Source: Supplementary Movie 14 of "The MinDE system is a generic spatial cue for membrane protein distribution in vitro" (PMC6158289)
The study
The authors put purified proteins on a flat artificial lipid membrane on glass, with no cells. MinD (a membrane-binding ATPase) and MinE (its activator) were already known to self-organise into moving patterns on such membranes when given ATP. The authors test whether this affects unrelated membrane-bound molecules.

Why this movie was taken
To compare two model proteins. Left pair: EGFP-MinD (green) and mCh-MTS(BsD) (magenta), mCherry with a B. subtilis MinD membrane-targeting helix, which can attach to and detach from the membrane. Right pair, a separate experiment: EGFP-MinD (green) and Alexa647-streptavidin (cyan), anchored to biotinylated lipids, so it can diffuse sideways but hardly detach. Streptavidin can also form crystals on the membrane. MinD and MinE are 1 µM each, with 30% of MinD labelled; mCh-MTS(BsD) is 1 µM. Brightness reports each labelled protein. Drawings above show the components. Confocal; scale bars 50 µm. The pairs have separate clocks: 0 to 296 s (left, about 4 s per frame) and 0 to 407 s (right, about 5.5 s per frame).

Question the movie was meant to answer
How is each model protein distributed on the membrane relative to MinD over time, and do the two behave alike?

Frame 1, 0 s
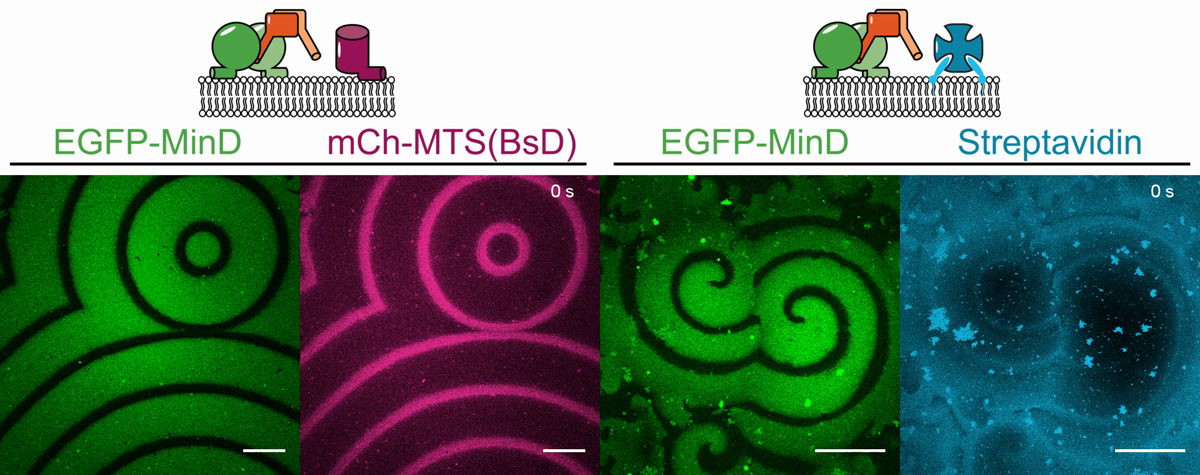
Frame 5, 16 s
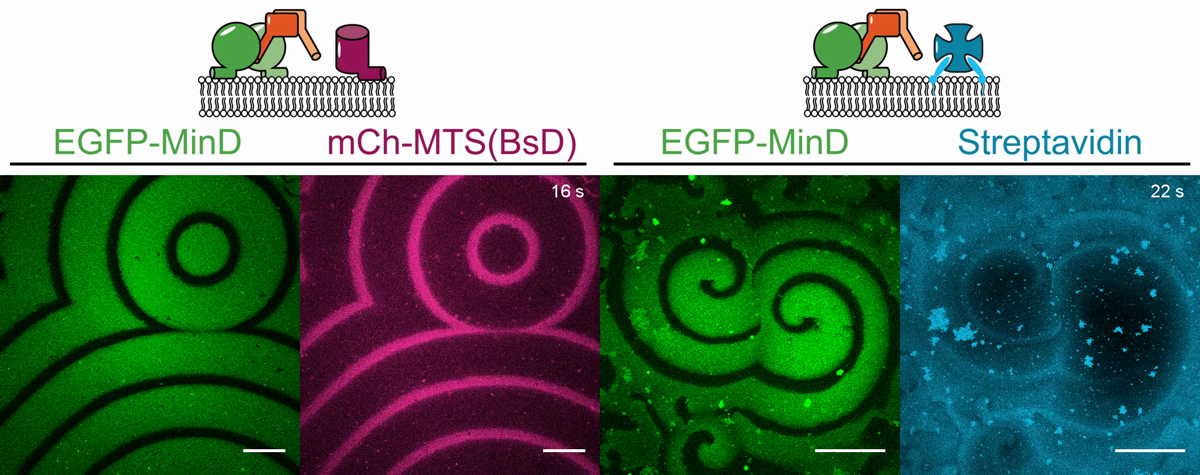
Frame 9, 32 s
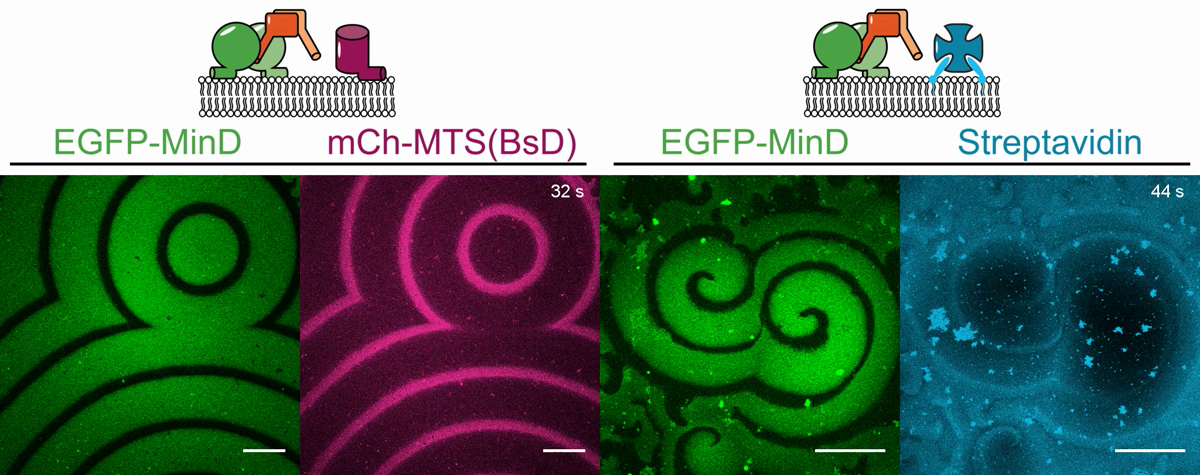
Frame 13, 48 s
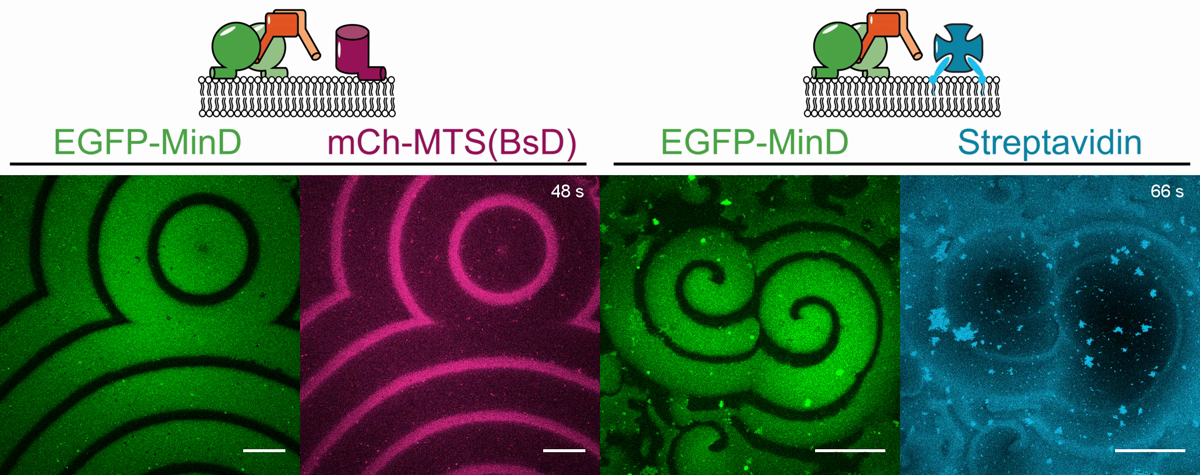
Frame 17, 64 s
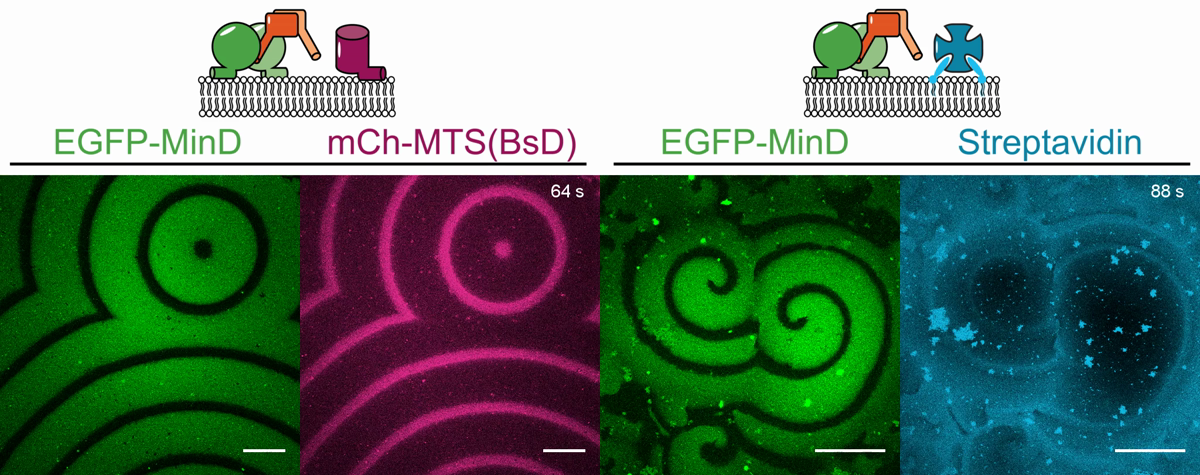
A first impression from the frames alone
Anchored streptavidin keeps broad depletions that outlast each wave and slowly deepen, while mCh-MTS(BsD) resets every cycle. Seen: both cores stay streptavidin-poor when MinD leaves, with only weak ridges along the MinD-poor arms. Averaged over rotations, the less depleted core loses about a sixth of its initial streptavidin, while the surroundings do not decline. mCh-MTS(BsD) fills and clears each site within about half a minute. Inference: each wave leaves a small net outward shift, a ratchet, of molecules that cannot refill from solution. The onset is not recorded, and the wave geometries differ between preparations, so transport is supported but not proven here. It largely answers the study's question, so the open parts are the ratchet size per wave and its balance with back-diffusion.

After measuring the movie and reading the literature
MinDE spirals keep anchored protein out of centres
Under running MinDE spirals a lipid-anchored protein stays scarce at the spiral centres even when MinD briefly leaves, and one of three centres kept losing it, whereas a protein that can hop on and off the membrane recovers every cycle; the source paper already reports this contrast.

Does lipid-anchored streptavidin keep a memory of passing MinDE waves while detachable mCh-MTS(BsD) does not? Yes for persistence, only in part for deepening.

What cannot be tested here comes first. No streptavidin patch was marked and followed, so the proposed ratchet, a small net shift per wave, is inferred. The force behind it is untested.

In 2 of 2 main spirals the hole outlasts the wave: when MinD leaves, the innermost right core rises only 3% and the left 15%, while the surroundings are several times brighter. mCh-MTS at its ring centre climbs from about 70 to about 190 and falls back in 3 of 3 cycles, with no loss in the cycle average.

Deepening is seen in one core of three. The left core loses 17.5%, with 21 of 21 blocks down, while far field and crystals do not dim. The loss remains in a disc that follows the spiral centre. The right core, nearly empty and near the display floor, is flat. The small bottom core goes the other way: it brightens from 80 to 98 while its spiral wanders. That speaks against general deepening, and equally against bleaching.

The first reader noted that onset was missing. Movie 4 starts uniform and its unevenness more than doubles, though its mean also falls 12%. In Movie 5 the core refills over minutes after vanadate stops MinDE, while the rim falls. In Movie 2, none of 5 detachable constructs develops a central hole. Running waves therefore make and hold the holes in the streptavidin experiments. Each of these rests on one movie.

As an inference, refilling fits a diffusion coefficient of 1.3-1.7 um2/s. The Movie 14 gradients then imply an outward drift near 0.05 um/s, perhaps up to 0.14, below the left wave speed of 0.37 um/s.

The finding is not new. The source paper states that spiral centres are depleted, plots it, reverses it, shows kymographs of these same spirals in Fig. 7a and Supplementary Fig. 8d, and contrasts the two cargos citing this movie. Peer review discusses the weak ridges. A 2019 review repeats it, and a 2024 paper ascribes such transport to frictional MinD fluxes, citing a 2021 physics paper I could not read. Left over are a per-turn number and three unequal cores in one field.

Verdict: persistence confirmed, deepening limited to one core, explanation supported, already published; low interest.

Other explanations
Bleaching: about 2% for the left core. Crystals +2%, far field +1.6%, bottom core up.
Display scaling or focus: about 2%. The trend differs in sign by place.
Pre-existing lipid or membrane defect: about 3%. Movie 4 starts uniform, Movie 5 equalises and the bottom hole fills; these spirals' own onset is not recorded.
Spiral movement as main cause of the left deepening: about 20%. The centre moved about 10 px (7 um), and the bottom hole shows that holes change when a spiral wanders; but the left minimum falls, the hole grows 33%, and the loss remains in a co-moving disc.
Wave geometry instead of anchoring explains the cargo contrast: about 5%. Movie 14 compares targets with spirals, and no streptavidin target pattern was opened. The paper reports the same contrast in microcompartments; those movies were not opened.

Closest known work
Nearest: PMC6158289 (opened; source): same phenomenon, same movie, same explanation. What is left is only the per-turn number and the unequal behaviour of the three cores.
PMC6803595 (opened, passages; 2019 review): restates large-scale streptavidin gradients and the propagating diffusion barrier, and credits Shih et al. 2019 Biophys J with independent streptavidin regulation; that paper was not found or read.
PMC11607352 (opened, passages; 2024): attributes such transport to frictional MinD fluxes (diffusiophoresis), citing Ramm et al. 2021 Nat Phys, which I could not read and which may quantify drift.
PMC10689845 (opened, passages): Dictyostelium lipid-anchored proteins sorted by differential diffusion; analogous, different system.
PMC9262947 (opened, reference list only): Min waves and FtsA-FtsZ.

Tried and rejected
General deepening: rejected (1 of 3 cores). Bleaching and scaling: rejected. Specks as bleaching standard: unusable, they ride on the background. mCh against MinD long-time correlation +0.83: opposite in sign to streptavidin (-0.91), probably uneven illumination, not used. Right-side wave speed failed to fit, so only the left is given. My first title said 'for good'; dropped because the hole is reversible.

